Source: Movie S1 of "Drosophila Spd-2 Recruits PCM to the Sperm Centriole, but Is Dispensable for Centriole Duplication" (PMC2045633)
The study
The authors examine the fly counterpart of C. elegans SPD-2, a protein needed in worm embryos for centriole duplication and for recruiting pericentriolar material (PCM) to centrioles. They use antibodies, a GFP fusion and a mutant to ask where the fly protein is found and what it does in different tissues.

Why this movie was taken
It is part of the basic description of the protein. A syncytial-stage Drosophila embryo expressing a DSpd-2-GFP fusion is filmed live. It is a single panel and a single channel, shown in greyscale: brightness reports DSpd-2-GFP. The caption identifies the bright spots as centrosomes; DNA and microtubules are not labelled. The embryo is in telophase at the start. Each frame is stated to represent 1 s, with playback at 45 frames per second; the file has 719 frames but only about 360 distinct ones, so elapsed time is unsure. No clock or scale bar is visible in the first and last frames.

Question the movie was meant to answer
How does the DSpd-2-GFP signal behave, in position and amount, over the embryonic cell cycle?

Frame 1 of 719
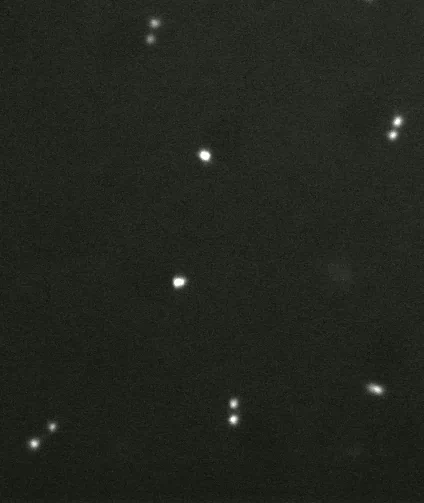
This is a fly embryo in its syncytial stage, when nuclei share one cytoplasm and divide rapidly and nearly synchronously, alternating S phase and mitosis on maternally supplied proteins. Each nucleus relies on centrosomes, centrioles wrapped in pericentriolar material (PCM) that nucleates microtubules, to build its spindle. In worm embryos SPD-2 supports both centriole duplication and PCM recruitment. The movie asks whether the fly protein stays on centrosomes throughout the cycle, or comes and goes as PCM grows and shrinks.

At this telophase start, DSpd-2-GFP is already concentrated at centrosomes, as compact foci over a dim cytoplasm, so the protein has not been lost from the poles at mitotic exit. Centrosomes are splitting: four sites hold two resolved foci, one is a single elongated focus, and the two central ones are still compact and very bright, probably because two centrosomes overlap there. In fly embryos, centriole pairs disengage around this time, and each daughter nucleus inherits two centrosomes that move apart around it to become the next spindle's poles. The mixture of spacings suggests slightly different stages of separation, though pairs stacked in depth would also look single. Nuclei and spindles are unlabelled, so which sites are sister poles is a guess.

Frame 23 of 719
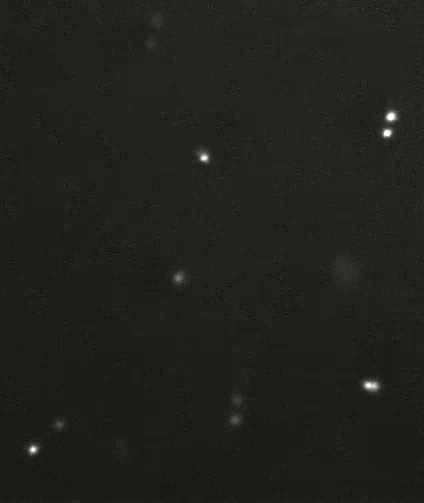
Sister centrosomes are now moving apart, the first step in placing one at each pole of the next spindle. The gap widens in all four resolved pairs, by about a fifth in the upper right-hand pair and by two-fifths or more in the lower-left and upper-left pairs, and the elongated focus resolves into two touching foci. The two compact central sites show unequal, side-by-side parts before the lower one dims, supporting the idea that each holds two overlapping centrosomes. In fly embryos, dynein pulling on astral microtubules and the actin-myosin cortex help drive this separation (PMC3069073); neither is visible here.

DSpd-2-GFP stays compact on the centrosomes as they move. Several foci fade, with a sharp drop near the end, but this is probably not synchronous loss: the right-hand pair stays bright while neighbours dim and blur, and a diffuse patch strengthens nearby. A shift in focal depth explains this better, so brightness cannot yet be read as protein amount.

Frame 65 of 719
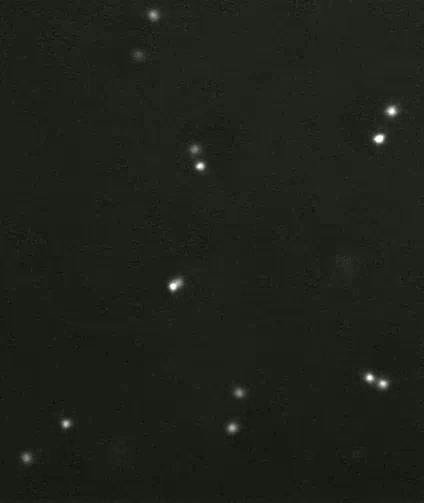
Sister centrosomes continue to separate at every site, and all seven sites now show two DSpd-2-GFP foci. The upper central focus splits early in the interval and its halves move well clear of each other. The lower one is still barely split: the second lobe seen beside it earlier reappears as it comes back into focus, which supports the idea of overlapping centrosomes. In the pairs already resolved, spacing grows by about half to three-quarters, fairly steadily, and partners mostly move in opposite directions. That fits motors pulling both sisters apart around each daughter nucleus, although neither motors nor nuclei are visible. The lower-left pair remains widest, so the sites share a program but differ in progress or in tilt.

The faded foci brighten again early on as the diffuse patch weakens, supporting a focal shift rather than loss of protein. In the lower-left pair the brighter partner even switches, so unequal sisters probably lie at different depths. DSpd-2 stays on both centrosomes as they separate, with no clear overall gain or loss.

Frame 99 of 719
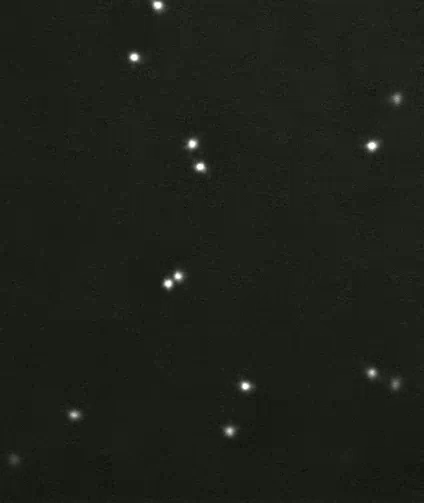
All seven centrosome pairs keep moving apart, and the lower central one has now separated cleanly into two DSpd-2-GFP foci of similar brightness, confirming two centrosomes at that site. Spacing grows by about a third to four-fifths. The upper right-hand and lower-left pairs gain the most distance and the two central pairs the least, so the centrosomes share a direction of change but not a rate, or are viewed at different tilts. Even the widest pair is still opening, which suggests its centrosomes have not yet settled on opposite sides of the nucleus, where the next spindle's poles would form.

DSpd-2 remains on every centrosome as it travels. The upper-left and bottom-centre pairs brighten while both right-hand pairs dim, then one right-hand centrosome recovers quickly. Opposite changes in nuclei sharing one cytoplasm argue against cell-cycle-wide recruitment or loss; shifting depth or focus is the likelier cause.

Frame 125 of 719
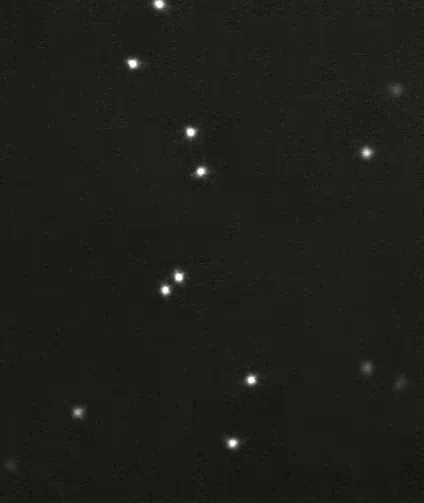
Sister centrosomes are still moving apart in all seven pairs, and the slower nuclei are beginning to catch up. The upper central pair widens by about two-thirds, the lower central pair by about half, and the bottom-centre and right-hand pairs by roughly a third, while the already wide upper-left and lower-left pairs gain only about a seventh. Slower relative growth in wide pairs would fit centrosomes nearing opposite sides of their nuclei, but none has stopped, and tilt could contribute. The lower central sisters stay equally sharp and bright, so they probably lie at similar depth, making their short spacing more likely a real delay than a foreshortened view.

DSpd-2 remains on the moving centrosomes. Both right-hand pairs and the outer lower-left centrosome fade and blur, while central foci stay bright and the lower bottom-centre one brightens. Loss toward the edges fits a curved embryo surface leaving focus better than synchronous DSpd-2 release.

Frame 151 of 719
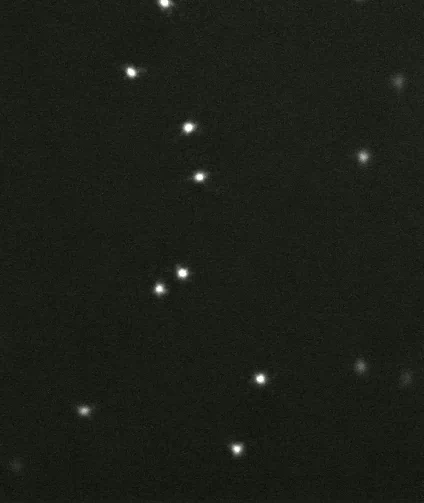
Centrosome separation continues in six of the seven nuclei, but the lower-left pair, the widest, has almost stopped. Its spacing changes by only a few percent while both DSpd-2 foci drift together toward the neighbouring nuclei, as if the nucleus and its centrosomes were moving as a unit. This supports the earlier idea that separation slows as sisters reach opposite sides of the nucleus, though tilt could hide further movement. The bottom-centre pair drifts the same way but still widens slightly, so local cytoplasmic flow or nuclear repositioning is possible.

The other pairs gain roughly similar distances, even though the close lower central pair widens by nearly half and the already wide bottom-centre pair by about an eighth. That suggests a shared separation mechanism acting on nuclei that started from different spacings.

DSpd-2 stays focused on every centrosome. Summed over the whole spot, the five best-resolved centrosomes now carry about a quarter more signal than around frame 99, unevenly (4 to 40%), while the cytoplasm has slowly dimmed. Bleaching cannot raise a signal, so modest recruitment during separation is likely, although better focus contributes in the bottom-centre pair.

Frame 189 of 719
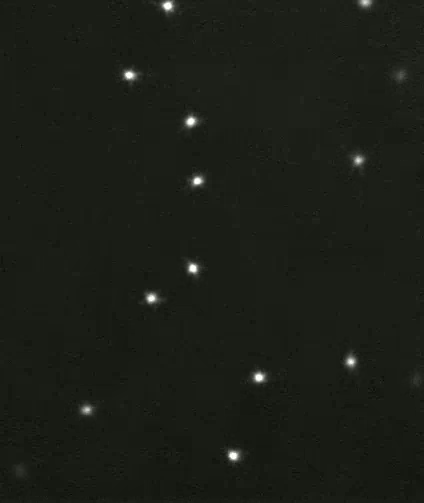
The embryo's nuclei are converging on a similar centrosome arrangement: lagging sister pairs separate fastest while the leaders nearly stall. The lower central pair widens steadily by almost nine-tenths and the lower right-hand pair by over two-fifths. The upper central, upper right-hand and bottom-centre pairs gain about a tenth to a fifth, but the upper-left pair joins the lower-left one at only a few percent. This strengthens the case for slowing as sisters near opposite sides of their nuclei. It is not a fixed stopping distance, because the upper right-hand pair is now widest and still opening; nuclear size, tilt or local pulling forces could differ.

DSpd-2 stays concentrated on all the centrosomes. The inner lower right-hand centrosome sharpens and brightens markedly while its sister stays faint, which fits movement into focus by one end of a tilted pair. Central foci hold their earlier gain even though the cytoplasm keeps dimming, so the embryo's centrosomes show no release and perhaps continued recruitment balancing bleaching. Another focus, probably a neighbouring nucleus's centrosome, is entering at the upper right edge.

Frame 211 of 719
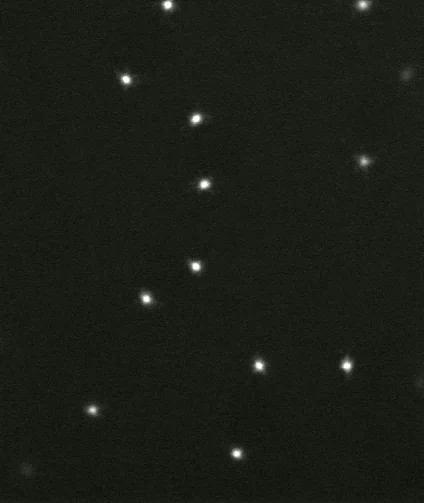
Centrosome separation is slowing across the embryo, with the closer pairs still catching up. The lower central pair gains about a sixth and the upper central and lower right-hand pairs about a tenth. The wide upper right-hand pair has now joined the lower-left one in nearly stopping, and both keep their spacing while drifting the same way, probably carried with their nuclei. The upper-left pair, which I described as almost stalled, widens by nearly a tenth, so that was a pause or a tilt effect.

In the bottom-centre pair, the inner centrosome advances steadily while its sister hardly moves. The two sisters of a pair can therefore move unequally, perhaps through different pulling on their astral microtubules or nuclear rotation; neither is labelled.

DSpd-2 stays compact on the centrosomes. The upper right-hand pair blurs slightly while the inner lower right-hand centrosome brightens, again favouring depth over cycle-wide exchange. Nothing yet marks mitotic entry.

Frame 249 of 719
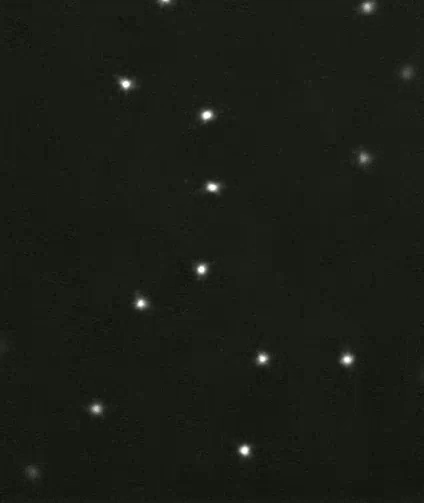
Centrosome separation is now nearly complete around most nuclei, and the late starters are still closing the gap. The lower central pair widens by almost a fifth and the upper central pair by about a tenth. The bottom-centre, lower-left and upper right-hand pairs change by only a few percent. That fits sisters settling on opposite sides of their nuclei, where the next spindle's poles will form, although the nuclei are unlabelled.

Movement is now often shared by both sisters. The upper central centrosomes travel together in the same direction while parting slightly, and the lower-left and bottom-centre pairs move with little change in spacing, probably carried by nuclear repositioning or cytoplasmic flow. The upper-left pair still opens by several percent, though one sister is leaving view.

DSpd-2 stays concentrated on the centrosomes. A lower central centrosome and the inner lower-left one dim and recover at different times, while the outer lower right-hand centrosome fades almost from view at the edge. This local, partly reversible variation again favours depth over cycle-wide exchange, with no sign of mitotic entry.

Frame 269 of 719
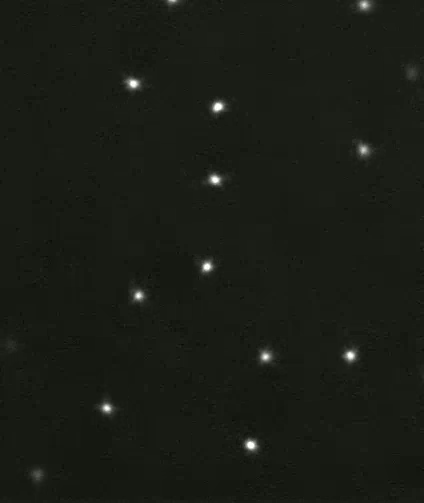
The embryo has entered a plateau in which most sister centrosomes hold their spacing, and movement of whole pairs now outweighs separation. The upper-left and upper central pairs change by only a percent or two, and the bottom-centre pair closes by a few percent. Only the lower central pair, still catching up, and the lower-left pair widen, each by about 7%.

Most centrosomes drift in roughly the same direction, as expected if cytoplasmic flow or nuclear repositioning carries the pairs. Unequal steps by sisters also turn the upper central and lower central axes by several degrees, probably through nuclear rotation or uneven astral pulling. The upper right-hand pair turns too and narrows by about 6%; its outer centrosome fades as the inner one brightens, so tilt could explain the narrowing.

DSpd-2 stays compact on the centrosomes. The inner lower-left centrosome sharpens and brightens, but no embryo-wide rise accompanies it, so the plateau brings no clear change in recruitment.

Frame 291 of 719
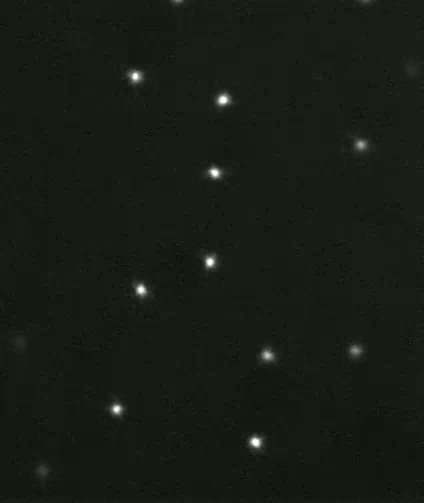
Centrosome separation has now stalled in nearly every nucleus. The lower central pair, the last to catch up, gains only about 1%, and the upper central, lower-left and upper right-hand pairs also hold their spacing, while the bottom-centre pair closes by about 3%. The two central pairs have stopped at nearly the same distance, roughly a fifth shorter than the others, so the nuclei probably share a stopping geometry, such as opposite sides of a nucleus, with tilt or nuclear size setting the apparent distance.

Most pairs still drift together, and the upper central and lower-left axes turn about 4°, which fits nuclei being carried and rotated with their centrosomes.

DSpd-2 stays compact on the centrosomes. The inner lower right-hand centrosome dims and blurs, and both upper right-hand ones weaken, while central ones stay bright, favouring focus over release. The brightest cores may be saturated, which could hide a modest rise. Nothing marks mitotic entry.

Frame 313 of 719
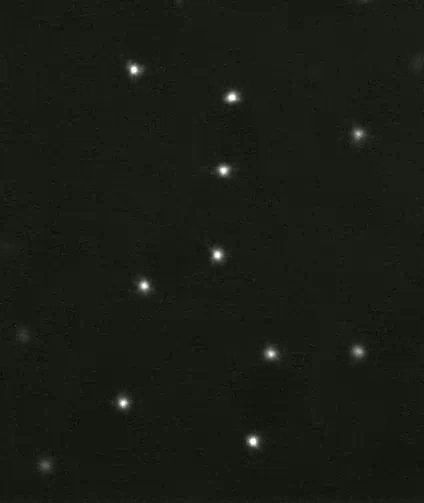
The plateau in centrosome separation was not final. The lower central pair, nearly stationary at first, then opens by about 7%, while its neighbour, the upper central pair, keeps its spacing. I suggested earlier that these two nuclei had reached a common stopping distance; the lower central pair has now passed it, so that match was temporary. The bottom-centre and lower-left pairs also widen by about 3%, small enough to be tilt or slight repositioning.

The upper central sisters travel together without turning, as expected if their nucleus is carried along by cytoplasmic flow. The bottom-centre sisters shift in opposing directions and their axis rotates about 4°, so local forces, probably astral pulling or nuclear rotation, act on top of the drift.

DSpd-2 remains compact on the centrosomes. The inner lower right-hand and outer lower-left centrosomes brighten modestly while central ones stay similar, again favouring focus over embryo-wide recruitment. Nothing identifies mitotic entry.

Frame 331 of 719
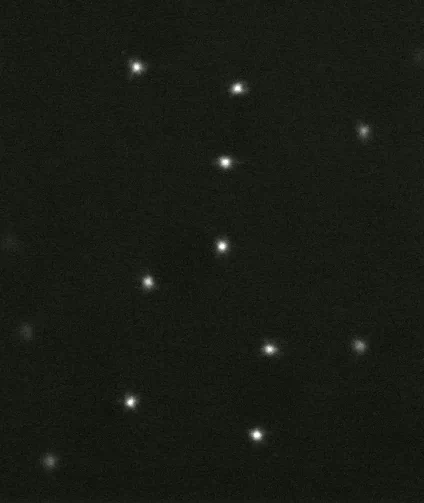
The embryo stays in the plateau: sister centrosomes hold nearly fixed spacings while whole pairs are carried and turned. The upper central, lower-left and upper right-hand pairs change by about 1–2% or less. The bottom-centre pair closes by about 3%, undoing its last widening, so such changes are probably tilt or small wobble around a set distance. The lower central pair is still opening slightly, by about 3%, the tail of its late catch-up.

The two central pairs travel farthest, broadly in the same direction as most of their neighbours, probably on cytoplasmic flow that is stronger there. Sisters take unequal steps within that drift: the inner lower central centrosome moves nearly twice as far as its partner, and several pair axes turn about 3°, as uneven astral pulling or nuclear rotation could produce.

DSpd-2 stays compact on the centrosomes. Both inner right-hand centrosomes dim, the upper one also blurring, while most central ones stay bright, again favouring depth over release. No spindle-like elongation marks mitotic entry.

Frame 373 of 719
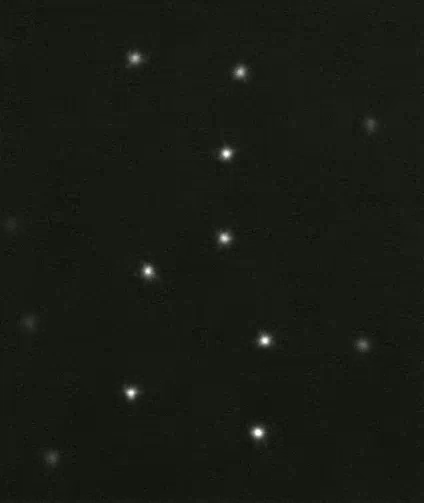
The embryo leaves the plateau in at least two nuclei, whose sister centrosomes part again. The upper central pair, nearly fixed for a long stretch, widens by about 10% in two short steps with a pause between, and the bottom-centre pair gains about 6%, half of it at once and the rest slowly. The lower central and lower-left pairs gain only 2-3%, within their usual wobble. I treated the plateau as a set distance, but for these two pairs it was not the limit. In other fly embryos, pole spacing rests briefly after nuclear envelope breakdown and then grows again as the spindle elongates (PMC3069073). Early spindle assembly would therefore fit, as would nuclear swelling or a flattening tilt; without DNA or microtubules, mitotic entry remains only a possibility.

Most pairs still drift together, and the extra spacing arises because one sister outruns its partner: the outer upper central and the inner bottom-centre centrosome.

DSpd-2 remains on every centrosome in view. The top and right-hand foci dim and blur late, while the bottom-centre ones stay sharp, so focus again explains this better than release, though a slight general decline cannot be excluded.

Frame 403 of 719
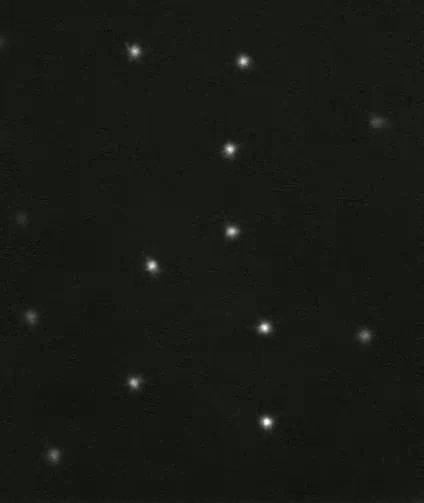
Sister centrosomes keep parting, now around three nuclei, so the plateau really is ending. The upper central pair widens steadily by about 8%, again because its outer centrosome outruns its partner. The lower-left pair gains about 6%, mostly late, as its inner centrosome joins the general drift while the outer one lags. The lower central pair gains about 4% early, then holds. The bottom-centre pair keeps its earlier gain and turns about 6°. Nuclear swelling or poles being pushed apart before spindle assembly would fit this renewed separation, but local drift or tilt could contribute, and nothing visible proves mitotic entry.

DSpd-2 stays on the centrosomes. Upper, lower central and right-hand foci dim and blur midway, then recover only in part: most return to nearly the same sharpness but carry roughly a tenth to a fifth less signal than before. A slight general decline, which I left open, is therefore likely, and bleaching or net loss from the centrosomes could each cause it. As the left-edge centrosomes sharpen late, the inner lower-left one blurs, so a shifting focal depth still adds local changes on top.

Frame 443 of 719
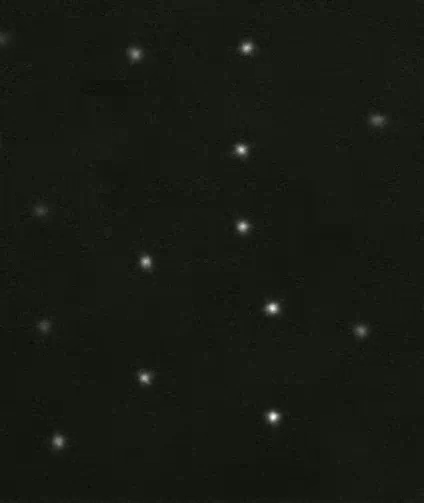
The embryo now shows its most coordinated pole separation since the plateau. Sister centrosomes around four nuclei, the upper central, lower central, bottom-centre and apparent left-edge pairs, part by about 14–19%, the lower central pair most. Separation is fairly steady except in the bottom-centre pair, where it speeds up late as the inner centrosome moves away. Lower central sisters move in opposite directions, and left-edge sisters do so along their pole axis while sharing a sideways drift, so drift alone cannot explain the widening. Spindle assembly pushing the poles apart, or anaphase B elongation, would fit. In fly embryos, kinesin-5 sliding of overlapping microtubules contributes to both, but without DNA or microtubules the stage stays uncertain.

The lower-left pair turns about 6° and does not lengthen, so its earlier widening was not the start of sustained separation; rotation or tilt may mask elongation.

DSpd-2 stays compact on the poles. Several upper and central foci dim midway and partly recover, while the outer lower-left one ends brighter, so focus still causes local changes, but the general slow fading continues beneath them. No abrupt, synchronous release accompanies the separation.

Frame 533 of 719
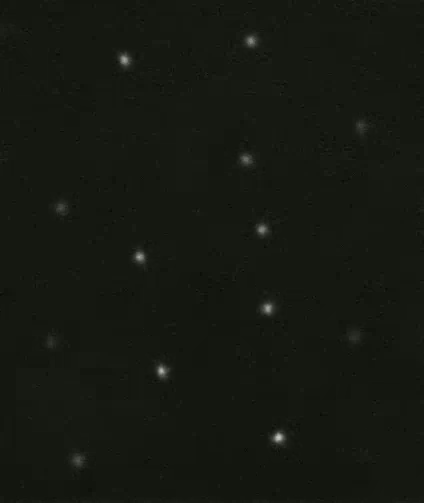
The embryo's poles keep being driven apart, now around at least five nuclei. Sister centrosomes of the upper central, lower central, bottom-centre and left-edge pairs part by roughly 16–22%, and the lower-left pair, which I described as not lengthening, gains about 15% while turning. Lower central sisters diverge in opposite directions, so drift alone is insufficient. All five pairs gain most of this distance in the first half of the interval and slow afterwards. A shared slowdown suggests a spindle nearing a steady length or finishing an elongation phase, probably as microtubule sliding is balanced by opposing forces. The poles still show single foci rather than the doublets seen in the opening telophase, so late mitotic exit is not yet evident, although close sisters could be unresolved.

DSpd-2 remains compact on the poles. Most foci dim midway and only partly recover, and the well-focused ones end with about a quarter less signal at unchanged sharpness. This shared fading is not explained by focus; the cytoplasm is dimming too, so bleaching is the simplest cause, but net loss of DSpd-2 as mitosis proceeds could contribute.

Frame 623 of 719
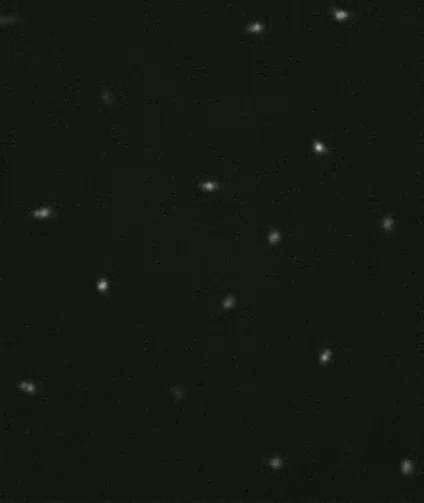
The embryo has probably gone through anaphase B into telophase. Around all five nuclei followed, the poles are driven apart by about 30–40% (the lower-left pair until its outer pole leaves view). Separation starts slowly, speeds up together midway and slows near the end, as expected when a shared mitotic trigger lets spindle microtubules slide apart. The previous slowdown therefore now looks like a spindle settling near metaphase length, and the earlier widening like spindle assembly rather than anaphase B.

As separation quickens, the single DSpd-2 foci become elongated or doubled, clearest at the left-edge poles and one right-hand pole. The left-edge and inner upper central foci stretch nearly across their pole-to-pole axis, but other foci stretch obliquely and the inner lower central one closer to along it, so the splitting follows no single direction. Centriole pairs are probably disengaging and moving apart, returning toward the opening telophase state, with each pole preparing two centrosomes.

DSpd-2 stays on the poles as they split. The inner lower-left focus nearly vanishes and the upper-left one fades, but right-hand foci sharpen, favouring focal depth over release at mitotic exit.

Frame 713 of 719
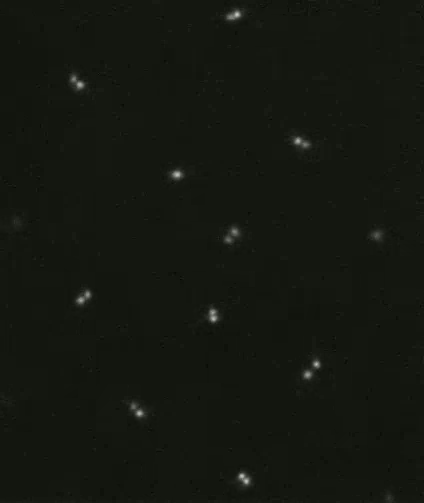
The embryo is back at the stage where the movie opened: telophase poles have each split into two centrosomes, equipping every daughter nucleus for the next spindle. Pole separation itself ends early in the interval: the upper and lower central poles reach their greatest distance and then move back by a few percent, while the bottom-centre and left-edge poles simply stop, so the force elongating the spindles has probably been switched off. Nine sites now show paired DSpd-2-GFP foci, and spacing grows progressively at the clearest one, the lower right-hand pole, where touching lobes become two distinct foci about twice as far apart. This strengthens the case for centriole disengagement, probably followed by motors separating the sisters. Different spacings again suggest unequal progress, although tilt contributes; one upper central focus stays compact.

Both sisters carry DSpd-2 as soon as they resolve, as expected if it stays bound through splitting. Upper-left and inner lower-left foci, nearly lost earlier, return as bright doublets, while left-edge and right-hand foci fade; this supports focal depth over release. Refocusing also makes splitting look more abrupt. DSpd-2 thus appears to persist on centrosomes through the cycle, but changes in amount at this exit cannot be separated from focus and bleaching.

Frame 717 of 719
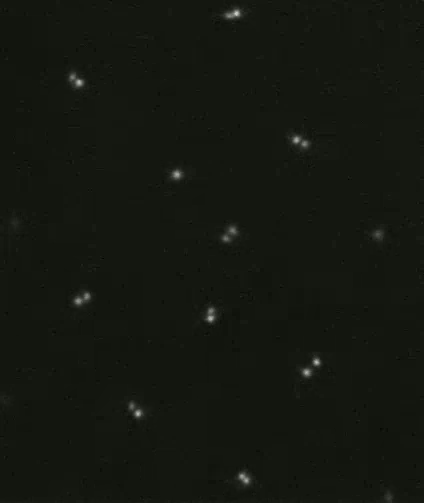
The embryo stays in the telophase-to-interphase state it has just re-entered, with newly split centrosomes only beginning to move apart. This interval is very short, and any widening is slight: the top, upper right, lower-left and left-hand pairs gain perhaps a tenth, the lower central doublet a little more, all close to the measurement limit, while the widest, lower right-hand pair nearly holds its spacing. The left-hand pair also turns by roughly 10°, reversing a small turn it made just before, so this is probably wobble from uneven astral pulling or rotation of the daughter nucleus. The compact upper central focus remains unresolved, so its centrosomes are either delayed or stacked in depth.

DSpd-2 stays on both sisters of every resolved pair, with only slight local dimming in the central ones. The movie thus ends about where it began, one division later, with DSpd-2-GFP visible on centrosomes through separation, pole elongation and splitting. It does not show whether the protein is needed for those steps.

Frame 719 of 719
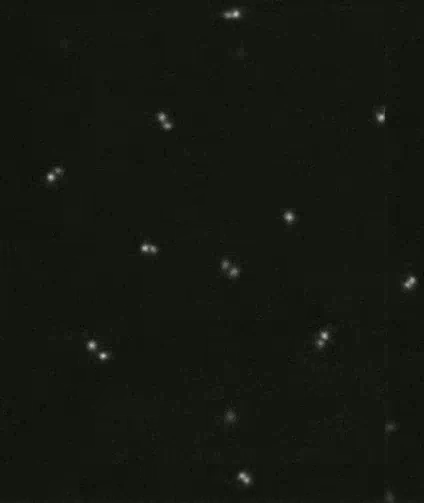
The embryo shows no identifiable biological change in this last interval: its centrosomes are still newly split, and DSpd-2-GFP still marks both sisters of each resolved pair. The apparent rearrangement cannot be centrosome migration. The central sites all reappear turned together by about a quarter turn, with their mutual distances, sister spacings and relative brightness essentially kept, while the pairs at the top and bottom edges stay put. Astral pulling, cytoplasmic flow or a rolling embryo would not turn one block of cortex rigidly within two frames and leave a sharp boundary that clips one pair, so this is almost certainly an image or file fault.

The doublet and faint focus near the right edge have no clear counterparts just before, and I would not read them as new centrosomes. The compact focus is still unresolved and the widest pair has not opened further, so the earlier conclusion stands: DSpd-2 remains visible on centrosomes through the cycle.

